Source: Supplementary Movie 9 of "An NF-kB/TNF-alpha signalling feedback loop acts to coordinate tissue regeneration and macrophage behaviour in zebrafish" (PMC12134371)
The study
The authors cut the tail fin of living, anaesthetised zebrafish larvae, film macrophages by time-lapse microscopy, and use drugs and genetics to test what NF-kB and TNF-alpha signalling do in macrophage behaviour and fin regrowth.

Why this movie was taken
It belongs to a set of uninjured tails, filmed for comparison with cut tails. The caption list says this larva was treated with 2.5 mM BMS-345541, an inhibitor of IKK2 that blocks NF-kB signalling; an untreated control was filmed separately. Text and captions number some neighbouring movies differently, but both fit this one. Macrophages are red (in this study labelled with mCherry through fms:gal4; UAS:NfsB-mCherry). Single panel, tail pointing left, with a small overview inset at top right. Scale bar 70 µm. The printed clock runs from 0:00:00 to about 65:01:32; the caption gives hours:minutes, but the paper does not confirm such a long recording, so its calibration is uncertain.

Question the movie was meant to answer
How do macrophages look and move in an uninjured tail fin when NF-kB signalling is inhibited?

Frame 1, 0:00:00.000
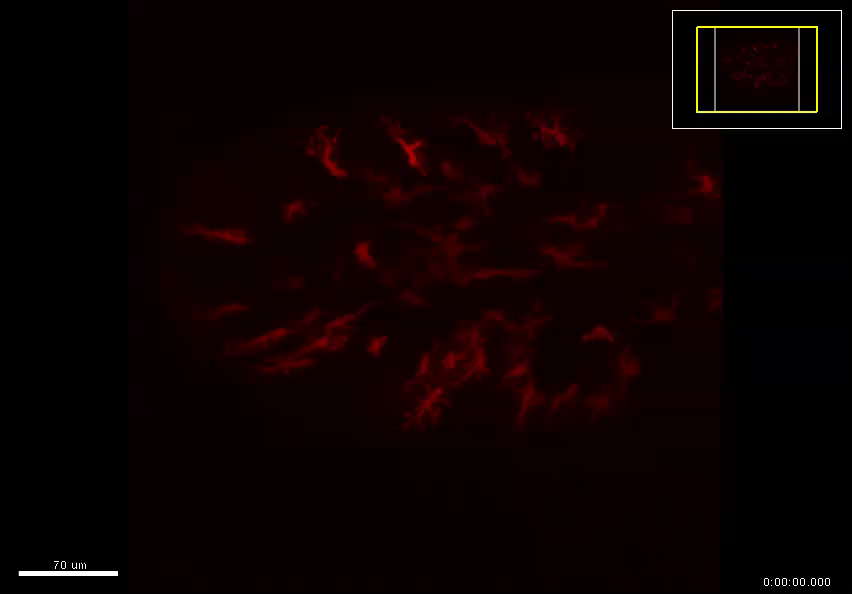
Resident macrophages populate this intact larval tail fin, a thin fold in which two epidermal sheets enclose mesenchyme and collagen-like rays (actinotrichia). In zebrafish generally, such cells survey tissue by extending and retracting actin-driven processes, clear debris and migrate toward wounds. IKK2 normally marks IκB for destruction, freeing NF-κB to enter the nucleus and switch on inflammatory genes such as TNF-α. BMS-345541 blocks that step. Without a wound, NF-κB drive is probably low, so this larva tests whether the drug alone alters macrophage shape or surveillance. mCherry reports cell identity and form, not NF-κB activity.

At the start, the macrophages are dispersed, with no wound-like cluster at the fin tip. Several cells toward the tip are slender, tens of micrometres long and aligned roughly along the tail axis, perhaps because they are squeezed between fin rays or matrix fibres. Others, along the flanks of the labelled region, carry branched processes, as expected of stationary, probing cells, while a few are compact. Inhibited cells can therefore still hold elaborate shapes, though one frame cannot reveal motility. The fms promoter is also active in xanthophores, so some branched, overlapping cells could be pigment cells; sustained migration would favour macrophages.

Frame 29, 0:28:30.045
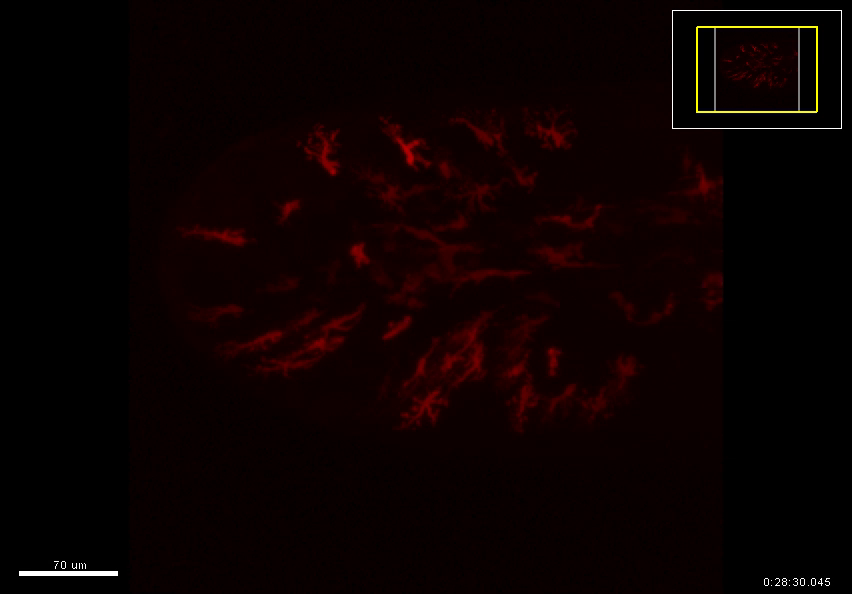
Macrophages in the inhibitor-treated fin are surveying it in two ways: a few compact cells crawl while most branched cells stay anchored. One compact cell within the ventral or dorsal flank group first creeps and reshapes, from wedge to lobed to elongated. It then advances in a burst and ends as a short rod, about 40 µm from its start and nearer the tip. If the clock is right, that averages about 1.4 µm/min and the burst reaches about 3 µm/min; a new image comes only every 5–6 minutes, so brief sprints would be missed. Another compact cell, beside the slender flank cells, stretches out and shifts about 20 µm, away from the tip and toward the midline. These differing directions suggest local exploration rather than recruitment to a shared cue.

Actin-driven protrusion and rear contraction probably power this crawling, which evidently persists in the drug, though only the control can show whether its rate is normal. The branched cells hold position while their tips rearrange, although the opening images are coarsely compressed, which hides their finest processes. Crawling supports macrophage identity for the compact cells, but some stationary cells could still be xanthophores.

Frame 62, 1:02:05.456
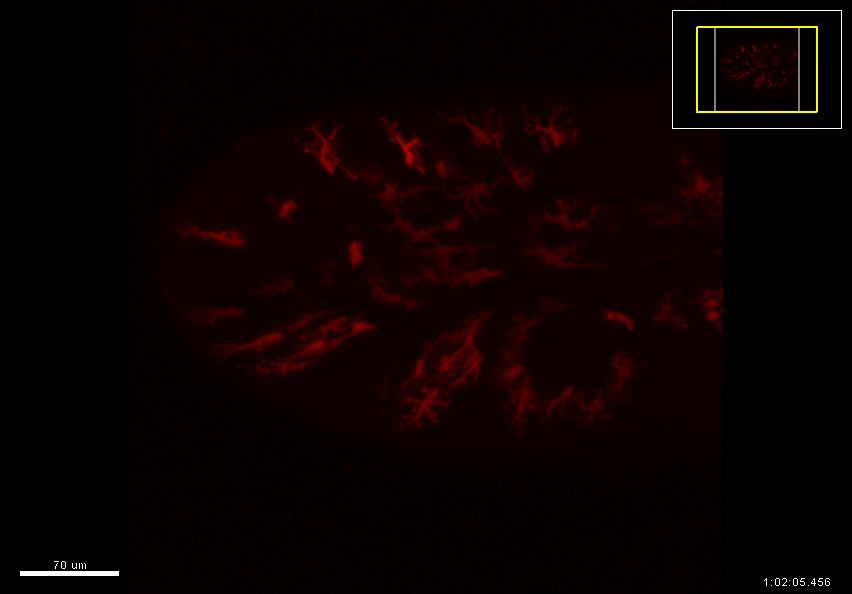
The inhibited macrophages keep patrolling, and both crawling cells reverse the headings they had before. The cell beside the slender flank cells, which had shifted trunkward, now moves roughly 20 µm tipward within about six minutes, then stays for the rest of the interval against their trunkward end. Contact or crowding may have stopped it, though the cells could simply overlap in depth.

The rod-shaped crawler, which had been heading tipward, curls nearly in place, then leaves the branched flank group. It covers about 55 µm toward the trunk and midline, changing between lobed and elongated forms, at up to roughly 3 µm/min if the clock is right. It ends where a two-armed neighbour has withdrawn its tipward arm. Such spacing could reflect mutual avoidance, but one encounter cannot show that.

Deeper in the fin, one long process shortens by about 20 µm and another cell grows new branches, while most flank cells stay anchored. Blocking IKK2 has therefore not frozen protrusion, retraction or turning. Two neighbouring crawlers that swap headings independently argue against a shared attractant.

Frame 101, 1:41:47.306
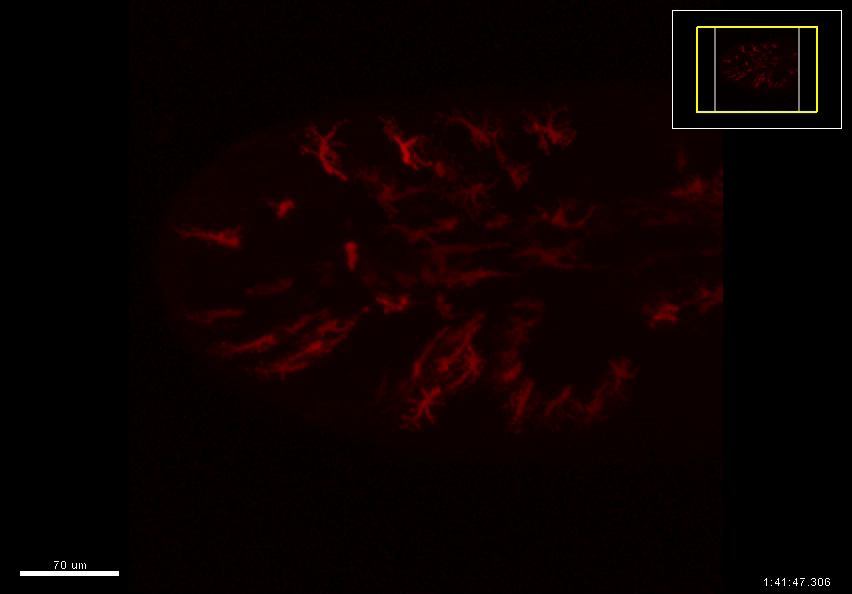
The macrophages are still patrolling under IKK2 inhibition, and one that had stopped now turns back, so its pause was temporary. The compact cell stays at the trunkward end of the slender flank cells for roughly another 13 minutes, then bends, detaches and backtracks about 20–25 µm toward the trunk, ending lobed and branched. It comes to lie over dim labelled material there. Part of that dim signal separates and shifts about 30 µm the same way while a second dim body stays beside the crawler, so the cells probably overlap in depth rather than trade places. Moving the front to a new side, presumably by redirected Rac-driven actin assembly, would explain the turn; contact with neighbours is only a possible trigger.

The other crawler stretches toward cells further trunkward and leaves its earlier site. A compact, then rounded cell appears among them and later spreads; it is probably the same one. Most branched cells keep their positions, with only their tips remodelling. The tipward cell's reversal gives no sign of sustained attraction to the fin tip.

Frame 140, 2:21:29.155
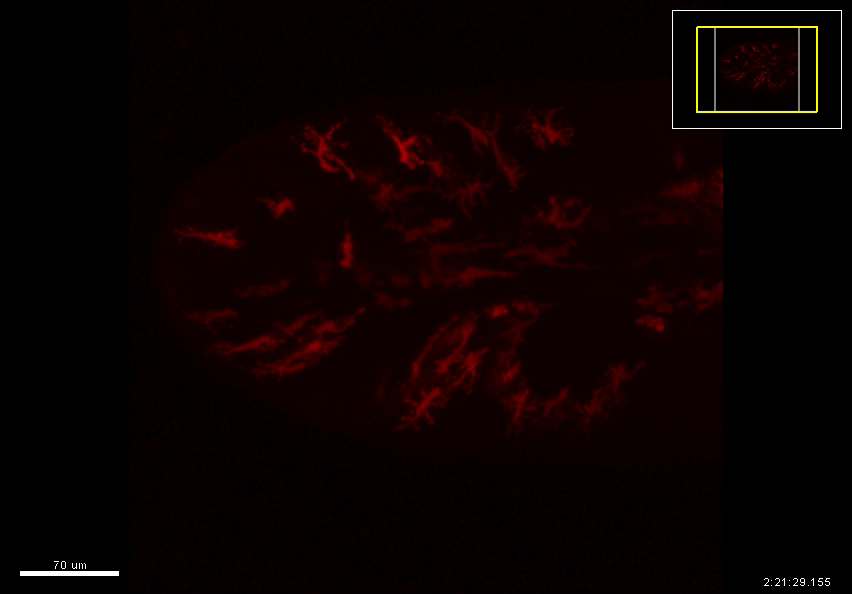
The macrophages continue to patrol under IKK2 inhibition, and the cell that turned back near the tip now seems to commit to a trunkward path. It leaves its lobed resting place, where a dim cell is still lying, so the two had overlapped in depth. It then moves along the midline edge of the branched flank cells, bending and stretching as it goes, while a dimmer neighbour travels ahead in the same direction. A bright compact cell ends about 75 µm from the first cell's start. If it is the same cell, it averaged roughly 2 µm/min, but both pass close to anchored cells, so identities could have been swapped. A shared route could reflect physical guidance by matrix or tissue borders, or a local cue; this movie cannot separate them.

Further trunkward, a compact cell appears to stretch toward the trunk, separate from its neighbours and return, leaving little net displacement. Near the tip, a midline rod thins and lengthens by about 4 µm while its body creeps only about 3 µm. Most branched cells remain anchored, so travel, local exploration and stationary probing coexist in the drug.

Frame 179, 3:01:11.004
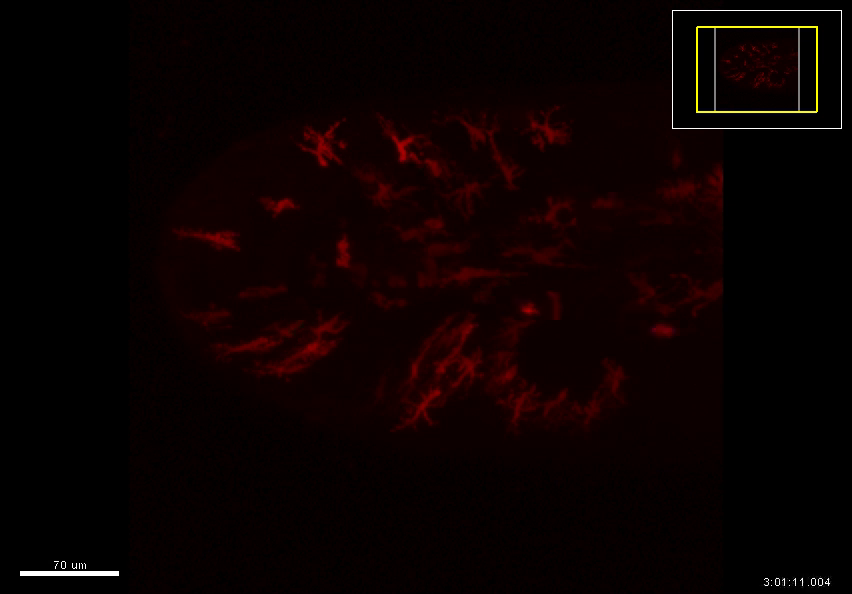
The inhibited macrophages keep patrolling, but the two trunkward travellers slow into stop-and-go movement. The brighter one first stretches along the anchored branched cells, slipping back slightly, then resumes its trunkward course, meets its dimmer neighbour and separates again as a compact cell. Each gains only about 20–25 µm in 40 minutes by the clock, so the earlier "commitment" included hesitation. A third, fainter cell leaves the same meeting place toward the midline and tip. Meeting and parting without merging suggests transient contact, though overlap in depth is possible.

The compact cell nearer the trunk elongates away from its branched neighbours, returns, then moves out again and ends as a smooth oval. Such shape cycling probably reflects alternating protrusion and actomyosin contraction.

Some anchored cells withdraw processes: a flank cell pulls in its long trunkward arm by about 13 µm, and the midline rod partly undoes its earlier lengthening. Nearer the trunk, the arms of a branched cell, already curved into an open ring, close for a moment as a bulge slides along their edge. A small lobed body then separates on the trunkward side. A mobile macrophage crawling over an anchored cell would explain this; a phagocytic cup is possible but less likely. IKK2 inhibition has not abolished this remodelling.

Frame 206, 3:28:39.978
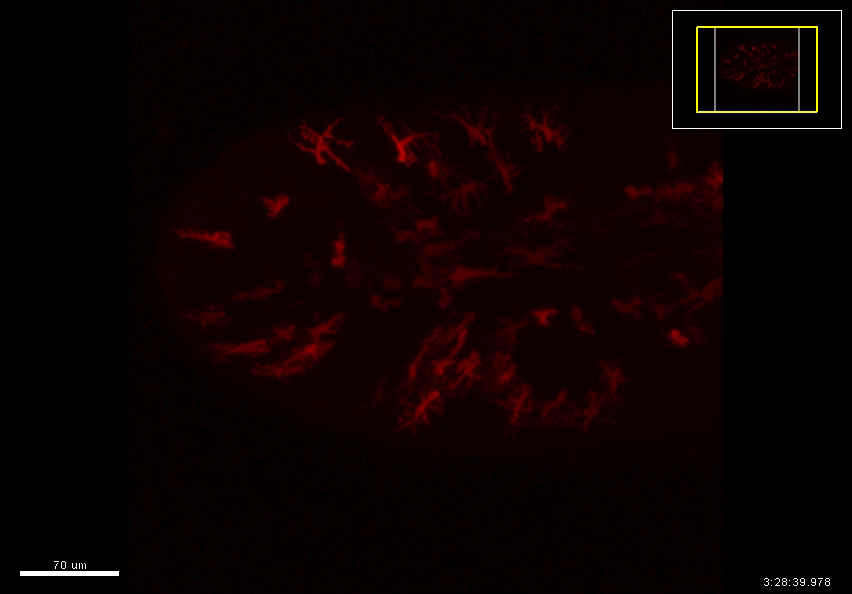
The macrophages keep patrolling in the inhibitor, and one reverses direction in mid-course. The smooth oval cell nearer the trunk crawls about 20 µm tipward, then rounds around a dark centre while still trailing a thin tipward process, and finally backtracks roughly 30 µm trunkward. Switching the leading edge from one end to the other, probably by redirected actin assembly, would explain this. The dark centre could be a vacuole or a fold.

The small body beside the ring-shaped cell now behaves as a macrophage rather than debris: it develops lobes, then travels about 20 µm trunkward to the elongated cells there. The ring itself opens without visible cargo, which favours crossing processes and a passing crawler over a phagocytic cup.

The two trunkward travellers creep on slowly, the dimmer ahead (about 20 µm) and the brighter spreading lobes. The flank cell that had pulled in its trunkward arm pushes it out again by roughly 10 µm, as expected of reversible probing. IKK2 inhibition therefore still permits both crawling and stationary probing.

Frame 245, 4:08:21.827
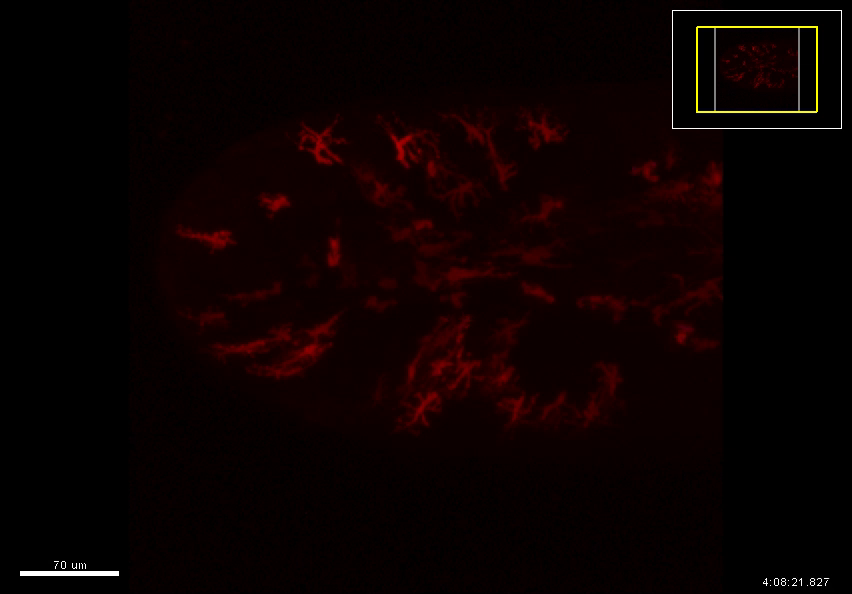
The patrolling macrophages converge and turn back, so the shared trunkward course breaks up without any wound. The brighter traveller creeps about 10 µm further toward the trunk, pauses, then veers off and moves roughly 20 µm toward the midline and tip, ending as a short rod. Meanwhile a branched cell further trunkward compacts and crawls about 20 µm tipward until it meets the dimmer traveller, and the two become one elongated signal. They are probably in contact or overlapping in depth; fusion cannot be inferred. Approaching neighbours might trigger such turns, but the order of events alone does not prove it.

Near the trunk on the opposite flank, the small macrophage that had left the ring-shaped cell reaches the elongated anchored cells, rounds up and disappears against them for a while. A lobed cell, probably the same one, then emerges about 15–20 µm away toward the fin margin, so crawlers seem able to pass over or under anchored cells. The formerly oval cell reshapes nearly in place. Near the tip, an anchored branched cell draws in a short midline-directed arm. Steering and retraction thus still operate in the inhibitor.

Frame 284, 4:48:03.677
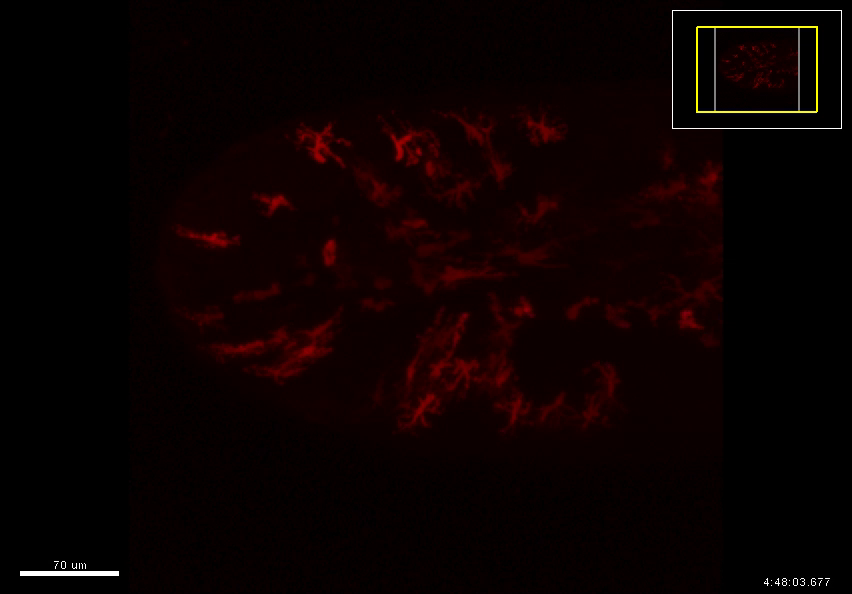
The macrophages keep patrolling in the inhibitor, and the two overlapping neighbours now part, which supports contact or overlap rather than fusion. Within about six minutes their shared signal resolves into two bodies. The tipward one moves roughly 20 µm further tipward, then lingers, while the other stays nearby and changes its branches.

The bright rod advances about 30 µm tipward, fastest at first (almost 4 µm/min if the clock is right). It then curls, extends toward the trunk and backtracks roughly 20 µm along a course nearer the branched flank cells, ending lobed. The slow, curled phase before the reversal fits front-rear polarity being rebuilt, probably through redirected actin assembly. Nothing shows what triggers it.

Near the trunk, a lobed cell stretches trunkward and gathers itself again with little net travel. On the opposite flank, the recently emerged cell crawls about 25–30 µm back trunkward and merges into the signal of the elongated cells. The midline rod near the tip rounds into an oval without moving away, and most branched cells stay anchored. Repeated reversals look more like local searching than directed recruitment.

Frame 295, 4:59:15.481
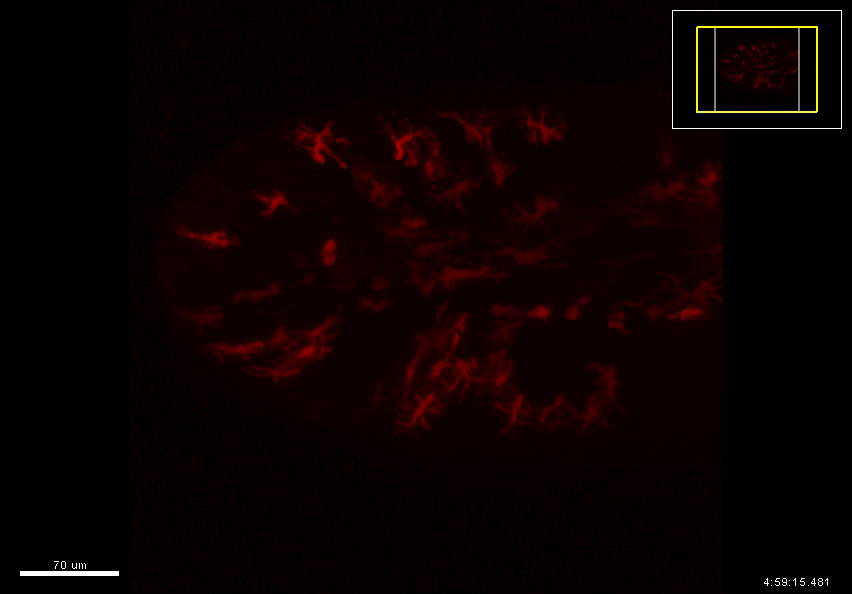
The reversal seen in the last interval now turns into real travel: the bright lobed macrophage rebuilds its polarity and crawls trunkward in the inhibitor. By about five minutes it has become a wedge with a broad trunkward front and a thin tail toward the tip, as expected of actin pushing at the new front while the rear contracts. It advances roughly 10–13 µm in all, mostly in that first phase, then draws in its tail and turns compact and lobed.

Its trunkward neighbour withdraws a curved arm and rounds up, then shows a short arm again. The gap between their bodies roughly halves without contact, so contact did not stop the crawler, though a local cue remains possible. Nearer the trunk, a compact cell stretches into a rod along the tail axis with little net travel.

The branched flank cells and the midline oval hold their places, so activity is confined to the mobile few.

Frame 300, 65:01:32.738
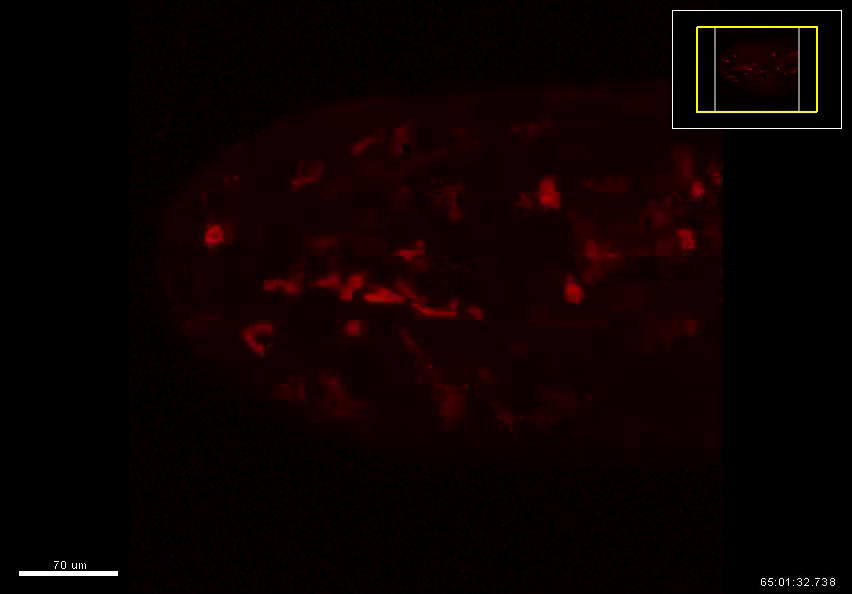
The labelled macrophages have a different arrangement at the end of the recording. The last image of the continuous series stays on show until about 5:03; the clock then jumps about 60 hours with no images between, so neither the pace nor the fate of any cell can be followed.

The branched flank cells are replaced by dimmer patches, while compact cells are scattered through the fin. Two near the tip curve around dark centres, perhaps vacuoles or engulfed material. Elongated cells form a roughly 155 µm line near the midline, possibly guided by a vessel or tissue border. No wound-like cluster marks the tip.

Migration, turnover or cell loss could explain this, and rounding could reflect contraction, drug stress or fading health. However, this image is coarsely compressed, so fine processes may be hidden, and the faint rim at the tip is largely carried over from the previous image, so the unchanged outline there cannot show whether the fin grew. The untreated larva's recording also ends with one isolated image after a long clock jump (to about 18 hours), so the jump belongs to how the series were assembled rather than to the drug. Only the first five hours securely show patrolling under IKK2 inhibition; this ending cannot be attributed to NF-κB blockade.

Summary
Macrophages patrol tissue by pushing out actin-driven protrusions and contracting their rear, and they stop or turn by moving the front. In this uninjured fin under IKK2 inhibition, patrolling is visible throughout the closely sampled period (0:00–about 5:00, one new image every 5–6 minutes). A few compact cells crawl, averaging 1–2 µm/min with bursts of about 3–4 µm/min, if the clock is right. Most branched cells stay anchored and remodel only their tips.

The two main crawlers reverse independently. One goes tipward until 0:28, then about 55 µm toward the trunk by 1:02. The other goes trunkward, returns tipward, pauses, backtracks by 1:41 and probably continues trunkward by 2:21; its course slows by 3:01 and later includes further reversals. Crawlers repeatedly overlap other cells and part again (2:53, 3:01 and between 4:08 and 4:48), so they had probably not fused. The midline rod creeps steadily, roughly 25 µm tipward over the five hours. Anchored neighbours shift about 3–9 µm the same way, suggesting that part of this is growth or tissue drift.

At 65:01, after an unfilmed 60-hour clock jump, compact cells and a midline line replace much of the branched pattern.

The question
With the inhibitor, labelled cells are dispersed and mostly branched or slender, while a minority crawl, pause and reverse. Their opposing headings, and the lack of a cluster at the tip, look like local searching rather than recruitment. The untreated control, filmed separately, shows the same mixture: anchored slender or branched cells and a few compact crawlers that wander and turn. Four control tracks averaged about 1.2–1.6 µm/min with steps up to about 3 µm/min, against about 1.3–1.9 µm/min and up to almost 4 µm/min for three tracks here. The inhibitor therefore does not visibly arrest steady-state patrolling. Published steady-state averages for peripheral tail macrophages at 3 days are somewhat higher, about 156 µm/h (PMC6413720), but were sampled more often, which lengthens measured paths. Control crawlers reach the tip zone, where none crawls here, but one larva per condition, with different cell numbers and sampling, cannot establish small differences. The 65:01 image cannot be attributed to the drug, and the mCherry label does not show that NF-κB was actually blocked.

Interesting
1. Labelled cells divide into anchored and mobile behaviours, in the control too, so the split does not depend on the drug. They could be two macrophage states, or some anchored cells could be skin xanthophores, which fms transgenes also label (PMC4596833). The split is clear (high confidence), its cause uncertain. Test: combine mpeg1 and pigment-cell reporters, then track each population.

2. Crawlers often pause or turn near neighbours, as at 1:02–1:41 and 4:08–4:48, yet also seem to pass across anchored cells, as at the ring-shaped cell before 3:01. This could be contact-dependent repulsion between mobile cells only, though depth overlap or chance is possible (low to moderate confidence). Test: image membranes rapidly in three dimensions, compare turning rates with and without contact, and ablate selected neighbours.

3. At 65:01, many cells are compact and two near the tip curve around dark centres. Engulfed material, vacuoles, drug stress or a change of focus or recording could explain this (low confidence in any cause). The control also ends with an isolated late image, so a late addition to both series is likely. Test: film continuously with vehicle and washout controls, and add lysosome, cell-death and phagocytosis markers.

